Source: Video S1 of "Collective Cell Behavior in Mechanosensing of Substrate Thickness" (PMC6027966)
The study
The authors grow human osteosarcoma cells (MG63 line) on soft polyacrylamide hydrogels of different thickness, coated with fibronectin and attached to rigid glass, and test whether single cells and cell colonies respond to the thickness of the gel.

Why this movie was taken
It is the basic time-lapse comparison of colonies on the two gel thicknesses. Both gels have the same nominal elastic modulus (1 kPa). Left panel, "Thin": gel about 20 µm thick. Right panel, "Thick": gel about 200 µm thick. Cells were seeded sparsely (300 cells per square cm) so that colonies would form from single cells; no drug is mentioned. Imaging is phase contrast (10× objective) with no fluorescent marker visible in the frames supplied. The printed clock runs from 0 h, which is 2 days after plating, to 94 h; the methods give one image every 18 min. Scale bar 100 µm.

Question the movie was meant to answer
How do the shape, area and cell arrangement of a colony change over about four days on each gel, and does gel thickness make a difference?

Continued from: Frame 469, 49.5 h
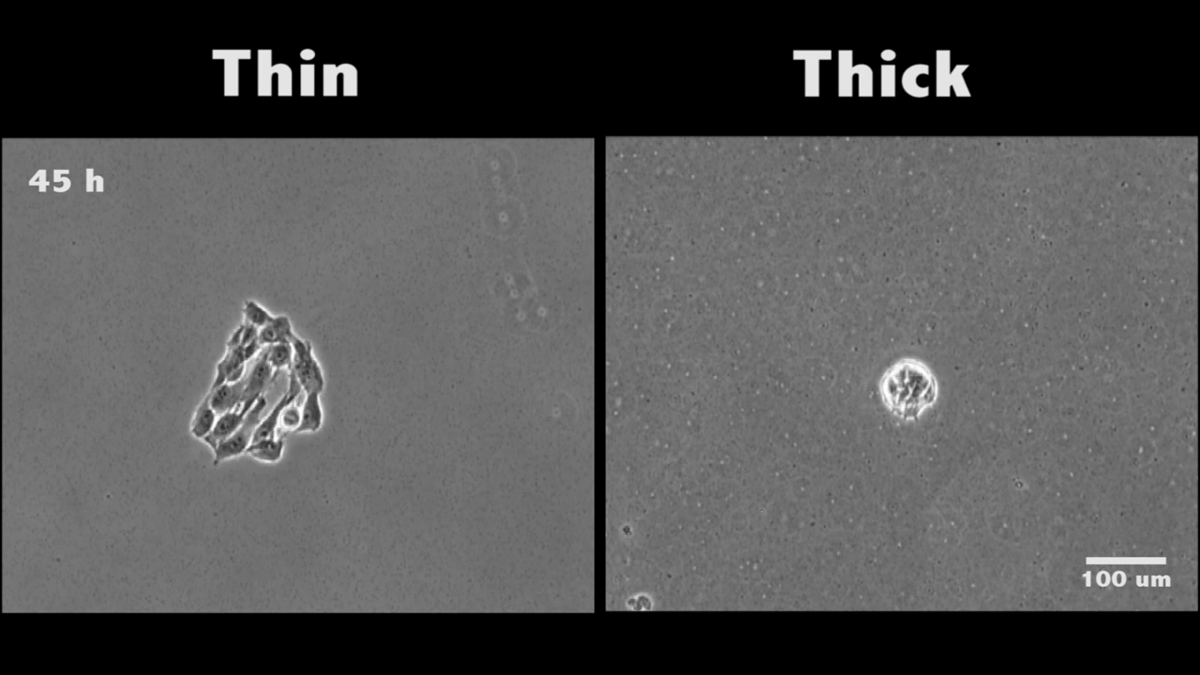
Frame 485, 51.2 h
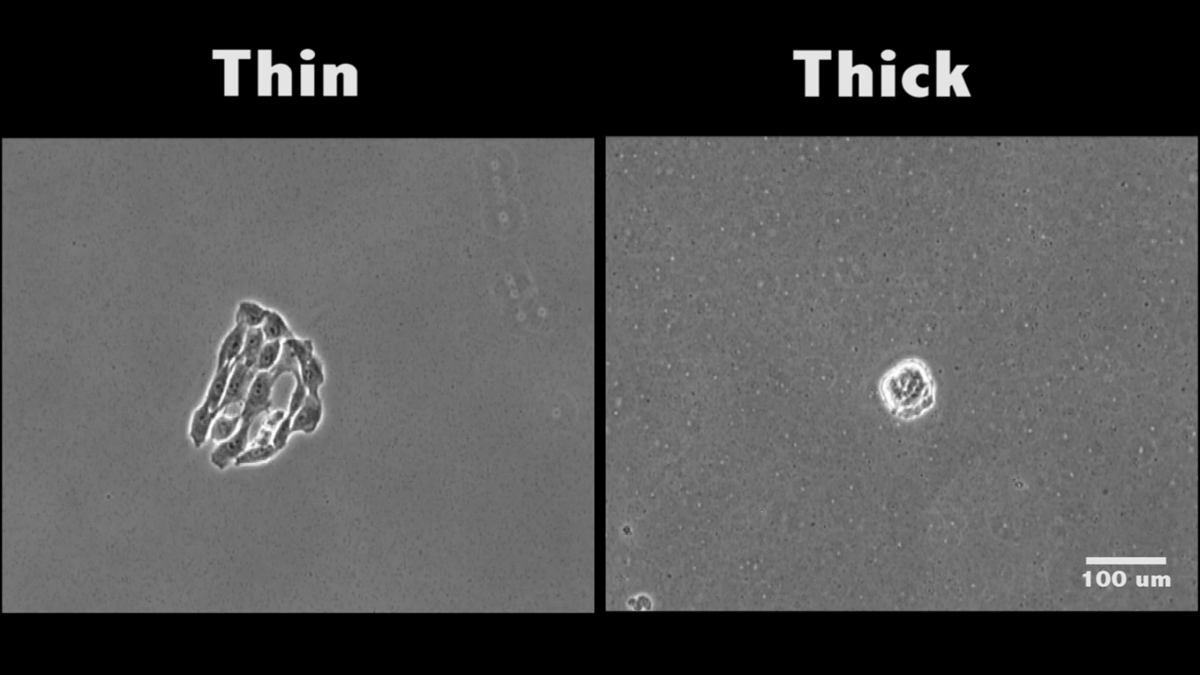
The thin-gel colony adds cells by two divisions in quick succession while tension seems to hold the sheet open. The rounded interior cell, already near metaphase at 49.5 h, is elongated and bright by 49.9 h, and by 50.4 h small flattened cells occupy its place, probably its respreading daughters. A neighbour then rounds, shows its own bar at 50.7 h and becomes a cluster of small bright bodies by 51.2 h, probably new daughters with blebbing cortices.

Beside them, a cleft opens into a smooth oval gap about 50 µm long, apparently bare gel. It persists after the first daughters flatten, so mitotic rounding alone does not explain it; surrounding cells pulling on their contacts and on the gel probably contribute. The cells still join around it, and overall span barely changes.

The thick-gel group stays a haloed mound about 75 µm across, only slightly reshaping its outline.

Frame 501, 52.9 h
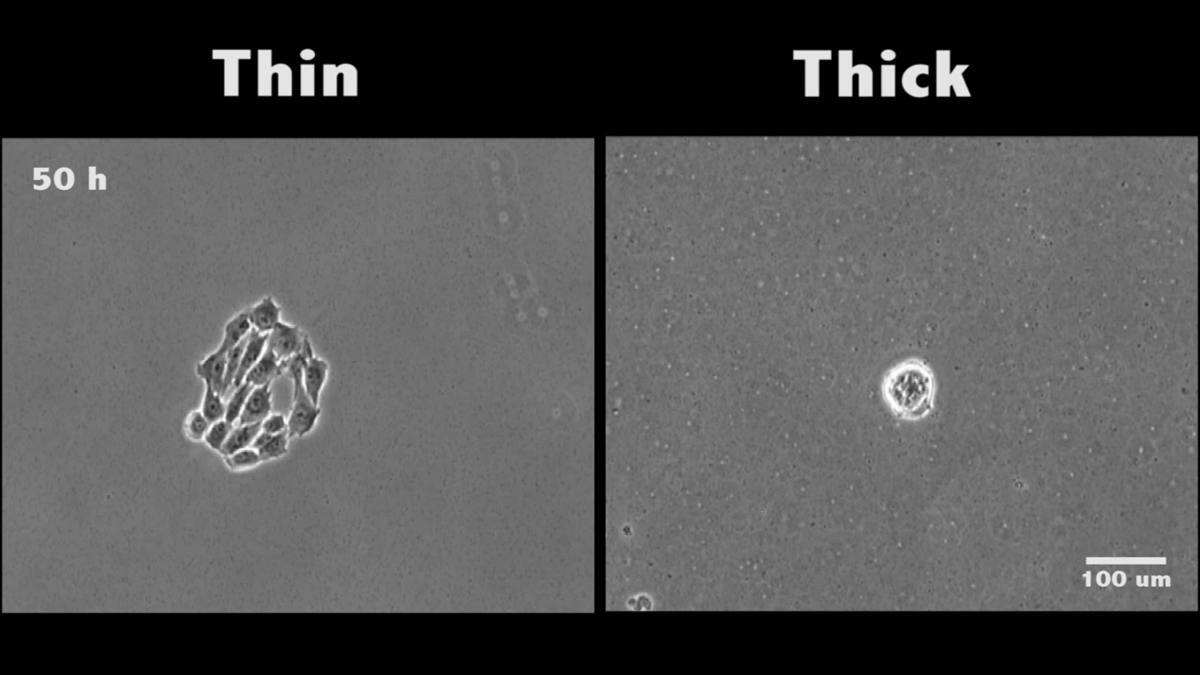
The thin-gel colony keeps adding cells while its members re-establish contacts after division. The cluster of small bright bodies beside the gap flattens by 51.6–52.1 h into small dark cells, which supports division over death there. Nearby, another cell toward the lower corner is round with a dark central bar at 51.4 h, probably in metaphase. It turns bright and lobed by 51.7 h, and two small flattened cells occupy its place by 52.1 h, so a third division follows within about two hours. The corner cell beside them then shortens and stays round and haloed through 52.9 h. It may be entering mitosis or losing grip, but I see no metaphase plate.

The oval gap stays about 50 µm long even as both sets of daughters spread, so tension between the surrounding cells remains a better explanation than mitotic retraction. Margin cells meanwhile put out short points and a broad, flat lamella on several sides. The outline becomes rounder with little change in span.

The thick-gel group remains a compact, haloed mound about 75 µm across, with a slightly smoother edge and no spreading.

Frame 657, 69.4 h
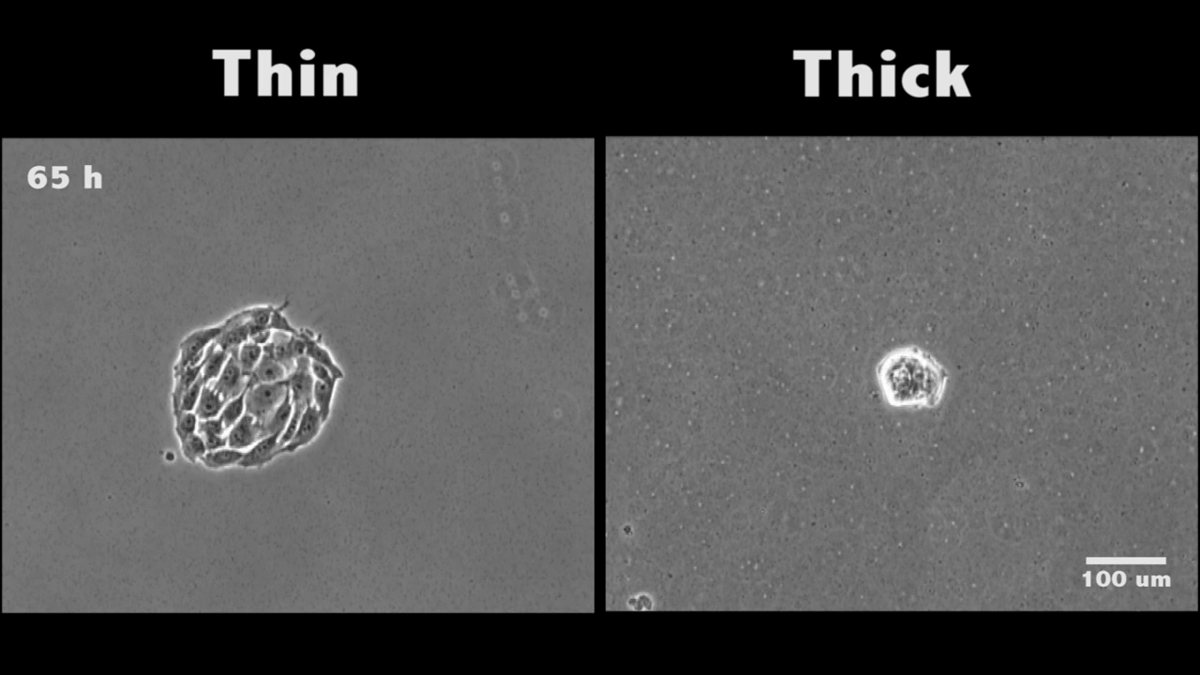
The thin-gel colony passes through a burst of divisions and comes out as a rounder, continuous sheet. Between about 54 and 59 h at least eight cells round up, several of them standing out from the margin, and each is followed by small bright bodies that flatten back into place. The 50 µm gap narrows during this burst and is closed by about 57.5 h, so new cells, and perhaps crawling, filled it. Smaller clefts keep opening and closing. From about 30% more area, now roughly 210 × 220 µm and 30–36 cells, little further flattening per cell is evident.

A margin cell extends a process from about 60 h that reaches some 70 µm by 62 h. As the outline rounds and draws in, the process thins to a thread while its end swells. By about 65 h the thread has parted, leaving a small dark body stuck to the gel. Its tip probably gripped more firmly than the cell could hold against tension along the rim; I see no nucleus in the fragment. Margin cells now lie end to end around broader interior cells, probably aligned by that tension, and a new spike leaves the rim at 69.4 h.

The thick-gel group pushes out lobes at 58.7–62 h and reabsorbs them. Its whole outline then shifts about 13 µm between 61 and 69 h while the gel texture around it stays still, so the mound probably moves as a unit. It ends angular, about 85 µm across and still haloed.

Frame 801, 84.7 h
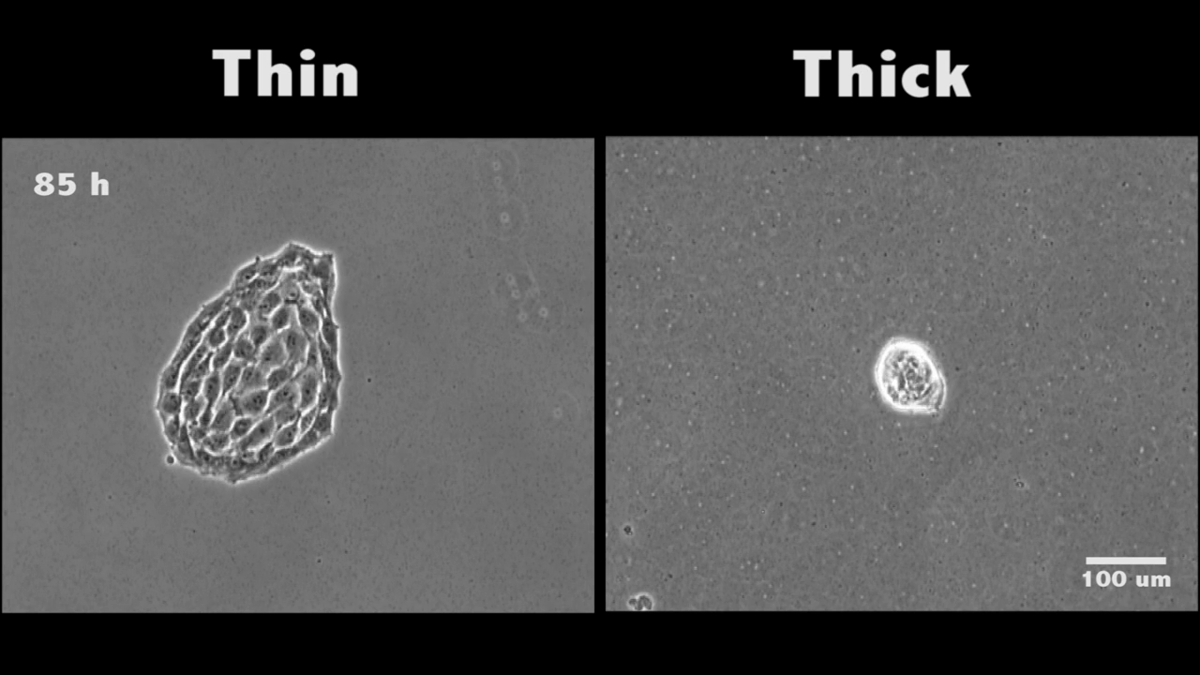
The thin-gel colony expands toward one end as a protrusion becomes a cell's new position, then fills in behind it by a second burst of divisions. The rim spike seen at 69.4 h lengthens to about 50 µm by 72.5 h, broadens into a column by 73.7 h and is occupied by a cell body by about 75 h, with neighbours drawn out behind it. A crescent gap opens just inside that end near 73 h and closes by about 78 h, which suggests that the advance stretches the sheet. From about 76 to 78.5 h at least eight cells round up, in the interior and in a row along the margin next to the new tip. Their small daughters flatten by 79.6 h into the space between tip and sheet, leaving a pointed end.

Later a rim cell with a central bar at 79.6 h is replaced by small cells at 80.9 h, and another rounds near 83 h and flattens by 84 h, so rim cells divide without breaking the border. By 84.7 h elongated cells edge polygonal ones, with long clefts between. The colony is about 240 × 300 µm with perhaps 50–60 cells, so area per cell has not clearly risen.

The thick-gel group pushes a low, less haloed shelf from one flank at about 71–75 h, draws it in, and reaches about 95–100 µm, still a haloed mound. At a similar span near 22 h the thin-gel colony was already flatter with separable cells, which weakens colony size as the sole explanation, though one colony per gel cannot settle it.

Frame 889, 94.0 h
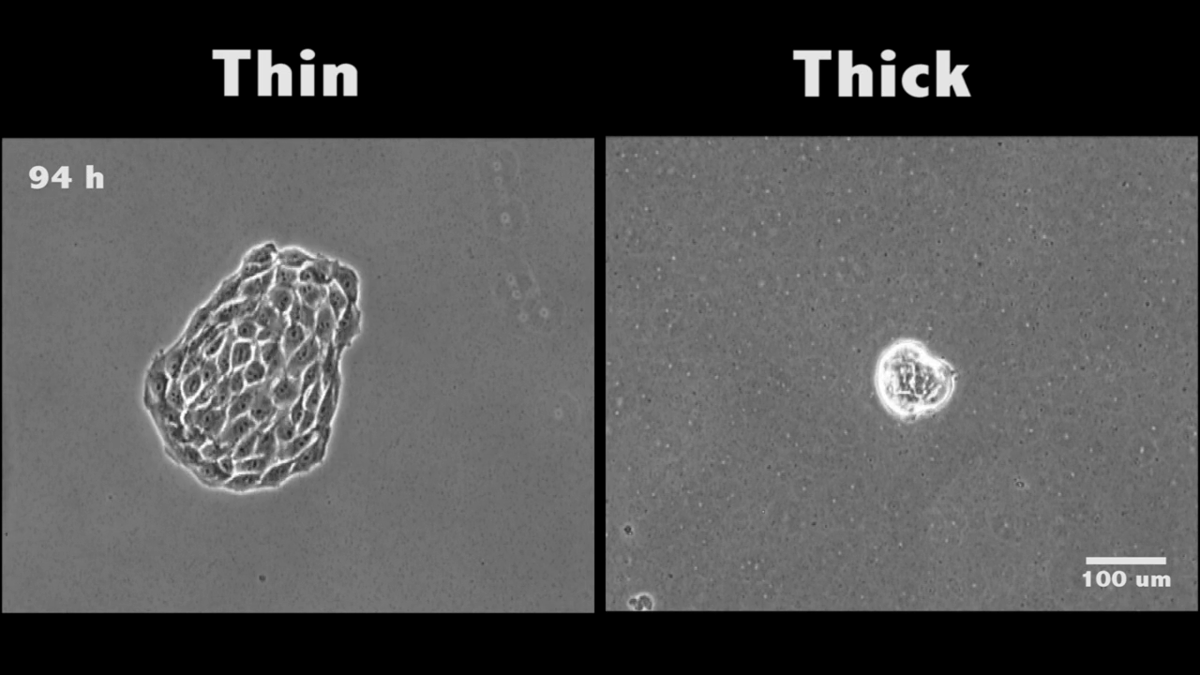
The thin-gel colony keeps proliferating, though fewer cells round up at once than in the burst near 77 h. Two interior cells are round and bright at 88.9 h and replaced by flattened cells by 89.6 h, probably divisions. A cell inside the lower margin rounds at 90.8 h, then becomes small bright bodies that flatten, probably another. Dividing cells still arise deep in the sheet, so crowding has not stopped division there, but one interval cannot show whether the rate has fallen or the cells are simply between bursts.

The colony widens from about 240 × 300 to 280 × 310 µm with perhaps 60–75 cells, so added cells can explain most of its area. Its margin advances over the small fragment left on the gel, which lies under or within the edge after about 86 h. Its former pointed end broadens as neighbouring rim cells bulge outward, and a lateral point lasting from about 90.2 to 93.4 h becomes a blunt margin. The long clefts behind the rim break up, so the ring is less distinct than at 84.7 h, suggesting its tension organisation is temporary.

The thick-gel mound reaches about 105 µm and keeps a small corner, perhaps locally better attached, but remains haloed. The contrast fits collective sensing of the glass, although one colony per gel and unequal starting numbers cannot prove it.

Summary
MG63 cells hold fibronectin through integrins, pull with actomyosin and stay joined to neighbours; colony form reflects the balance between grip, contractility and cohesion. On the thin gel, about five cells at 0 h divided and respread (3–6 h), reaching about ten by 22 h. Divisions at 27–34 h were followed, from 33 to 53 h, by anchored marginal processes, cells moving into them and clear flattening, without lasting direction. A 50 µm gap opened near 50 h and closed by about 57.5 h during a division burst. A process stretched from the rim broke near 65 h, leaving a fragment. A rim spike became a new cell position at 70–75 h, and another division burst followed. A ring of elongated cells bordered polygonal ones at 69–85 h, then loosened. At 94 h perhaps 60–75 cells covered about 280 × 310 µm.

On the thick gel, the group stayed a haloed, probably tall mound, growing from about 50 to 105 µm while repeatedly putting out and reabsorbing spikes and lobes; it splayed open only briefly near 14 h. Integrin and actomyosin roles come from other work. The printed clock advances in 5 h steps and jumps from 70 to 80 h, so times are good to about 2–3 h.

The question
Partly answered. The thin-gel colony changed from compact to a broad, angular, then rounded sheet, its area rising roughly 15-fold. The thick-gel mound's area rose roughly fourfold and it never stayed flat. The frames at 44.0, 52.9 and 94.0 h show this best; 0.0 and 5.1 h show no clear thickness effect. Over the whole movie thin-gel cell number rose nearly as fast as area, but between 38 and 53 h area doubled while the count rose only from about 17 to 20, so cells did spread. At 22 h the thin-gel colony was already flatter, at a span the mound later exceeded, which fits collective sensing of the glass. In two other paired recordings from this study the thin-gel colony also ended larger, though one of these pairs seems to show this same thin-gel colony and their thick-gel colonies were more angular, so the smooth mound is not universal. Here, one colony per gel, unequal starting numbers and uncountable mound cells prevent proof, and force was not measured.

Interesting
First, thin-gel divisions came in loose bursts, near 4, 30, 56 and 77 h, roughly 21–26 h apart. A clone still partly in step after founding would do this; chance clustering in a small colony is possible. I am moderately confident in the last two bursts. Nuclear labelling and lineage tracking would decide.

Second, the rim became a nearly continuous ring, broke one of its own processes, then loosened. Its cells may share a tensile actin cable, or be aligned by crowding. The pattern is clear, the cause uncertain. Labelled myosin and laser cuts, with recoil measured, would separate these.

Third, the thick mound's outline shifted about 13 µm between 61 and 69 h while the surrounding gel surface stayed within 1 µm. The shift is real, but whether the cells slid together on weak adhesions or spread on one side and withdrew on the other is unclear. Nuclear tracking in 3D with gel beads would decide, and would also show whether the mound proliferates more slowly or simply stacks its cells.

